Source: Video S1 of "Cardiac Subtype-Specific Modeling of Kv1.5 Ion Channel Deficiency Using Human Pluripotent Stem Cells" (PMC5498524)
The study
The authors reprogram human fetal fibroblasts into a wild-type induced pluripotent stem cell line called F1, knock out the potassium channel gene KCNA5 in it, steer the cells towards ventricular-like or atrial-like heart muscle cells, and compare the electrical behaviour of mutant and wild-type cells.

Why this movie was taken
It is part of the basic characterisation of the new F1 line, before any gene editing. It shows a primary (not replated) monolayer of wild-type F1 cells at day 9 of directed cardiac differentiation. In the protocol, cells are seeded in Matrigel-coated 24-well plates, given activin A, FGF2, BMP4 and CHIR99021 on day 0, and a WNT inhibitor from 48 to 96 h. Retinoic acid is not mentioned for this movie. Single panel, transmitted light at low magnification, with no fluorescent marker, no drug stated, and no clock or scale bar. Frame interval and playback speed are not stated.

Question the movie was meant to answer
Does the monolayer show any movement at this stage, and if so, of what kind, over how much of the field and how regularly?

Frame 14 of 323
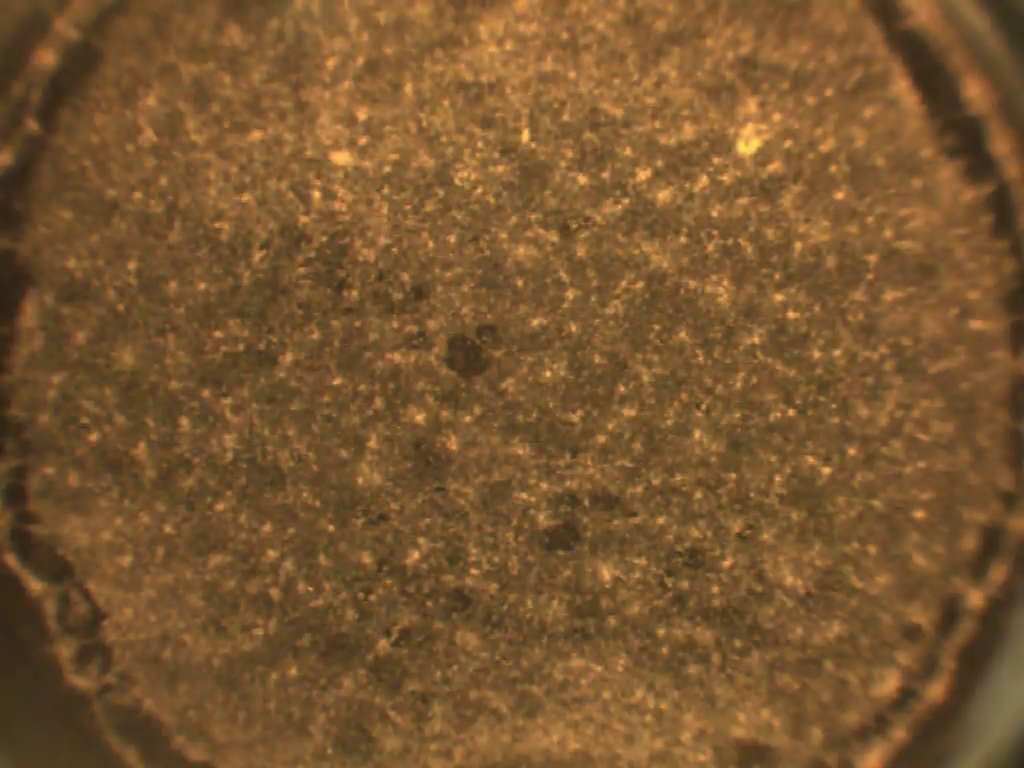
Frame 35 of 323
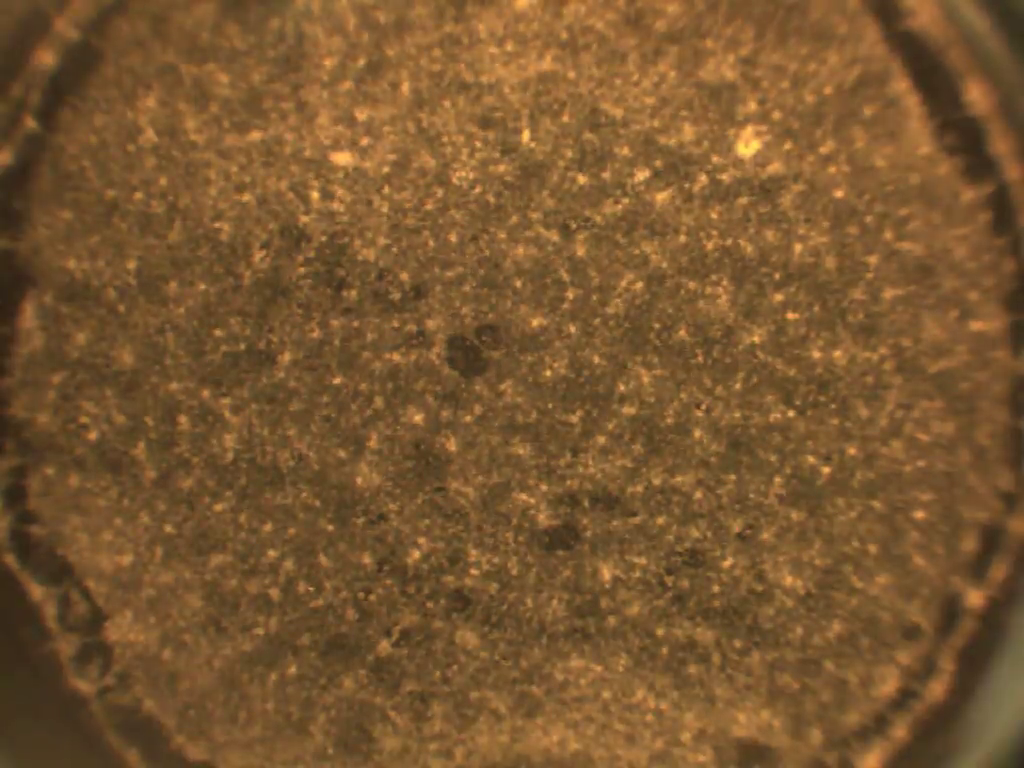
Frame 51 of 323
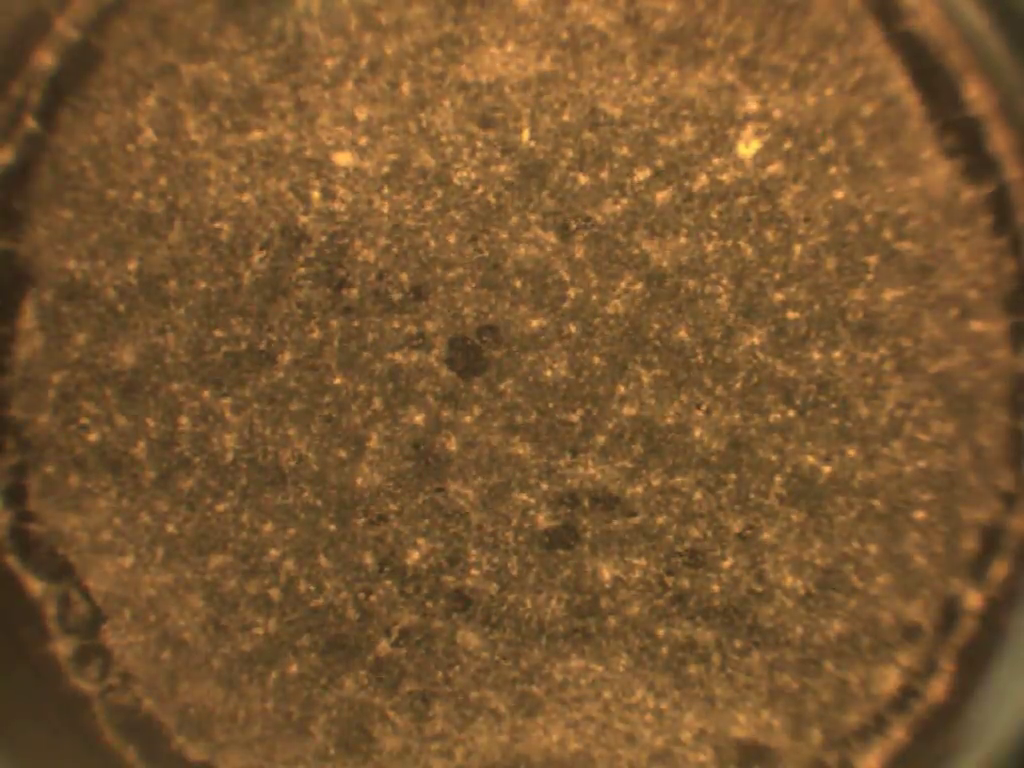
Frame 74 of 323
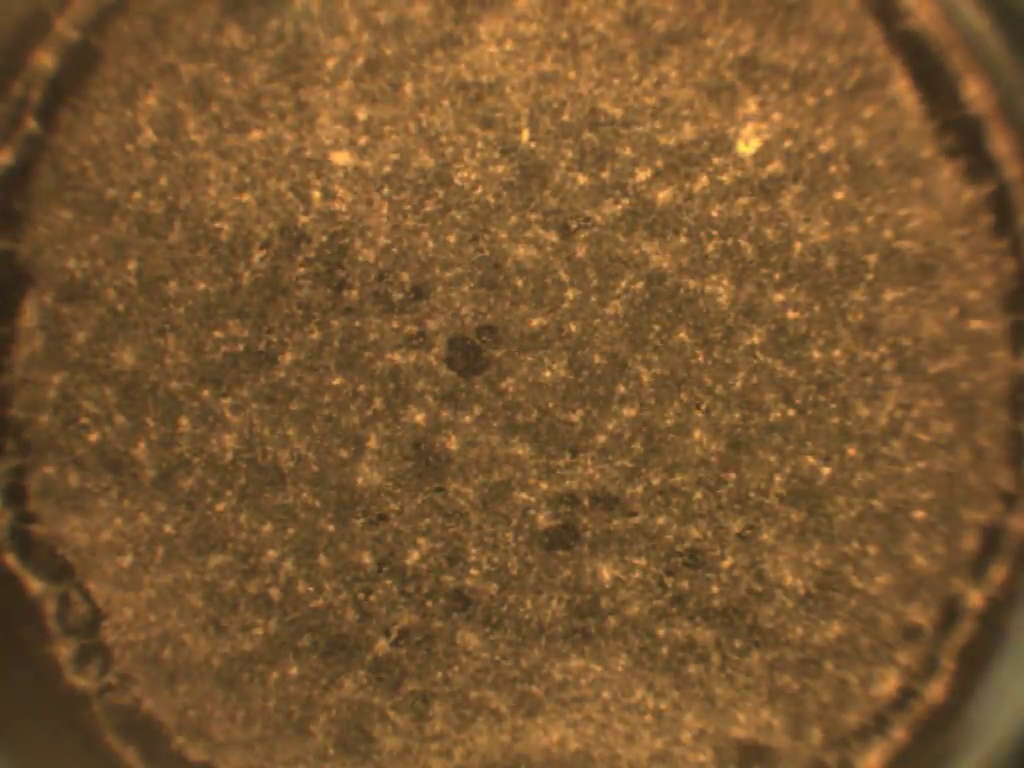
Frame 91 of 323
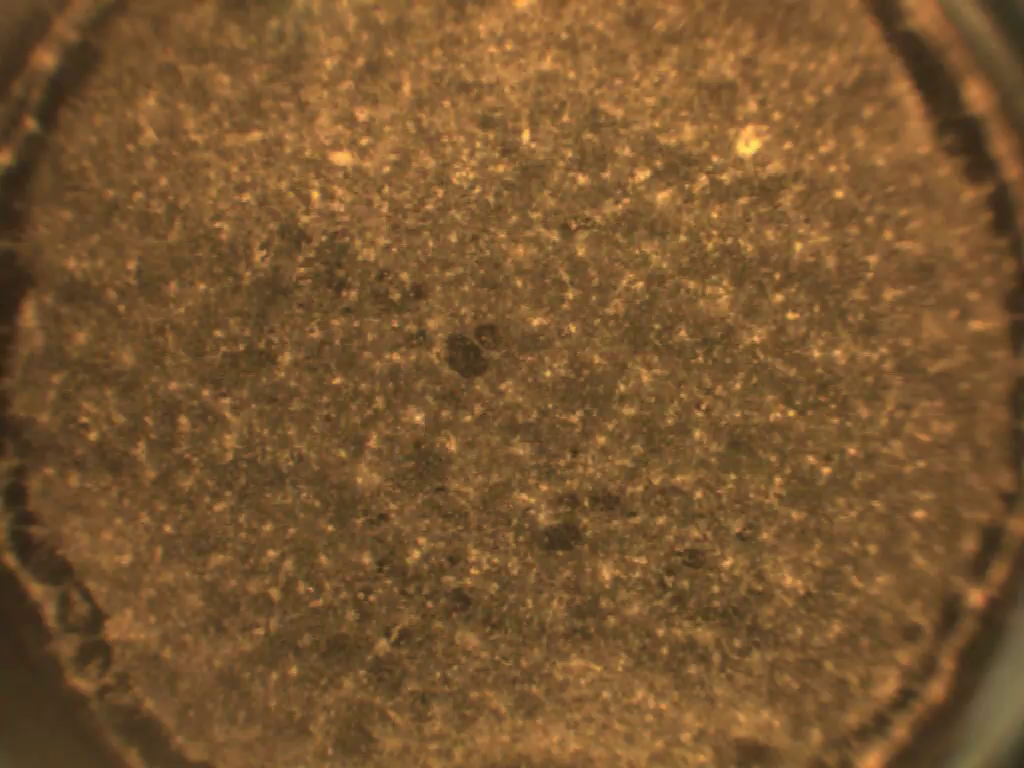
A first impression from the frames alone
Very closely spaced, very slow contraction-like wave train, resembling primitive heart-tube conduction rather than a beating monolayer. Seen in the frame-by-frame notes: about ten fronts lie on the well at once, spaced about a twelfth of its width, and each place repeats about every 62 frames. The contact sheets alone are too coarse to show this. Calculation with two assumptions: a well of about 16 mm gives a spacing of roughly 1.3 mm. If the file plays in real time at 30 to 60 frames per second, fronts travel at roughly 0.6 to 1.3 mm per second. Even at four cycles per second they would stay near 0.5 cm per second. The older human atrial-like sheets cited in the notes conduct at about 5 cm per second. Established: weak sodium current and sparse gap junctions slow conduction, and early heart tubes show slow, peristalsis-like waves. Inference: day-9 cells may be relaying a calcium-current-dependent impulse through sparse junctions, so that a pacemaker or re-entrant rhythm fits many waves into one well. Slow intercellular calcium signalling partly carried by non-muscle cells is a less likely alternative.

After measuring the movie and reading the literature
Heart sheet crossed by slow, crowded contractions
In one recording, a nine-day-old sheet of human stem-cell heart muscle does not beat all at once: bands of contraction about one millimetre apart creep across it, apparently far more slowly than in older sheets, and the paper does not mention this.

What cannot be tested comes first. This is one well in one recording; frame rate, scale, voltage, calcium and cell identity are missing, and the two other movies are close-ups of replated cells that cannot show such waves.

Within it, the sheet is rhythmic but not simultaneous. 42 of 44 blocks repeat every 61-62.7 file frames; two bottom blocks run slower. Contraction reaches neighbouring places in turn, as curved bands 84 pixels apart in both halves of the movie, one-twelfth of the well. Measured paths carry up to 6.3 cycles, so about 7-9 fronts fit the visible height, not ten.

The bands are mechanical. With brightness normalised away, tissue texture still moves 0.25-0.30 pixel at the wave frequency, ten times the decoy, and compression coincides with brightening. Surroundings are quiet. The wave pattern contains 45 defects where a noisy plane wave gives none, or 15 if noise is doubled, so some weak defects may be noise. Lamp flicker cannot do this.

One trap is real: only about 61 distinct pictures exist, irregularly held. That could disguise speed or direction but not spacing. The apparent direction is probably true: brightening is faster than fading in 179 of 180 blocks, and fronts expand in 27 of 33, though six converge.

The 24-well format implies spacing near 1.3 mm. At an assumed real-time 30 frames per second, speed is about 0.63 mm/s and the cycle 2.06 s, like the ventricular interval of older cells in Figure 3A. Without the clock, even 4.5 contractions per second gives only about 6 mm/s. The nearest paper opened reports 35 mm/s at day 18, rising later. So the reader's slow, crowded waves stand, conditional on well size.

The mechanism does not follow. Poor excitability and sparse junctions would slow a relayed impulse, but at 0.63 mm/s an action potential of 0.2 s would span only a few cells. Weakly coupled pacemaker cells beating in staggered order could make the same picture, defects included. Slow calcium signalling is less likely, although the bright phase fills about half the cycle, long for a twitch. Calcium current, connexins and likeness to a heart tube are hypotheses.

All five main figures and Figure S1 were viewed; none maps this sheet, and the passages and legends searched report no waves. Ten searches found slow immature conduction and spiral waves, but not millimetre spacing in a primary human sheet. What is left as new is that spacing, in one well.

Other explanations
1. Phase waves among weakly coupled pacemaker cells, no relayed impulse (~30%). FOR: short spacing allowed; 45 defects; nearly common period; cells beat from day 6. AGAINST: uniform spacing and mostly expanding fronts suit a relay but do not exclude this. Missing test: pace or cut the sheet.
2. Slow intercellular calcium or smooth-muscle-like waves (~10%). FOR: below 1 mm/s if real time; bright phase about half the cycle (0.48), long for a twitch. AGAINST: cardiac protocol and whole-sheet contraction. Missing test: calcium map plus troponin stain.
3. Temporal aliasing or reversed direction (<5%). Cannot change spacing. AGAINST: next alias 5.4-6.3 Hz at 30 fps; rise faster than fall in 179 of 180 blocks; expanding fronts. FOR: 6 of 33, or 12 of 43, blocks converge.
4. Rolling-shutter flicker, compression or surface ripples (<3%). AGAINST: curved fronts, quiet surroundings, texture motion, a bottom patch at its own rate. Held frames are real but only coarsen time.
5. Movie sped up or slowed (~15%, not exclusive). Alters mm/s, not spacing. A wrong well size would alter both.

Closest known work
Nearest: PMC5339708 (opened, passages): human ESC cardiomyocyte monolayers, ~35 mm/s at day 18 to 120 mm/s at day 28. Same: human monolayer, slower when young. New here: day 9, spacing ~1.3 mm, at least ~6-fold (about 55-fold if real time) slower, dense wave train.
PMC5509676 (opened, passages): atrial-like human sheets, 5.4 cm/s; induced rotors 3.0 cm/s, cycle 312 ms, so ~9-mm wavelength (calculated); 0.96 cm/s near the core. Same: rotating waves in human sheets. Differs: induced, longer waves.
PMC6004038 (opened, passages): HL1-6, ~41 mm/s, spontaneous micro re-entry. Differs: cell line, faster.
PMC5059139 (opened, passages): mouse crescent and day 7-8 ESC-derived cells, calcium waves at onset of beating. No spacing or speed in the passages read.
PMC7210299 (opened, passages): hiPSC-CM optical maps, 15-mm samples, age-dependent syncytium; its velocity graph was not viewed.
Zebrafish first-heartbeat and chick-monolayer work recalled from memory was searched for and not found here, so prior art there is not excluded.

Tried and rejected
Mains-flicker banding, my first suspicion from row kymographs: rejected. Aliasing and reversal: tested by repeated-frame timing, block-wise curvature and waveform. Per-pixel defect count: too noisy, replaced by ring test in both halves and noise surrogate (0 at measured noise, 15 at double). 'Ten fronts' cut to ~7-9. All defects as rotors: rejected. Frame rate from the file: no container available.
AGAINST MY READING: two bottom blocks run slow; 6/33 to 12/43 blocks converge; phase per image did not follow file-frame interval closely (r = 0.21), so file timing is irregular; duty near 0.5 is long for a twitch.

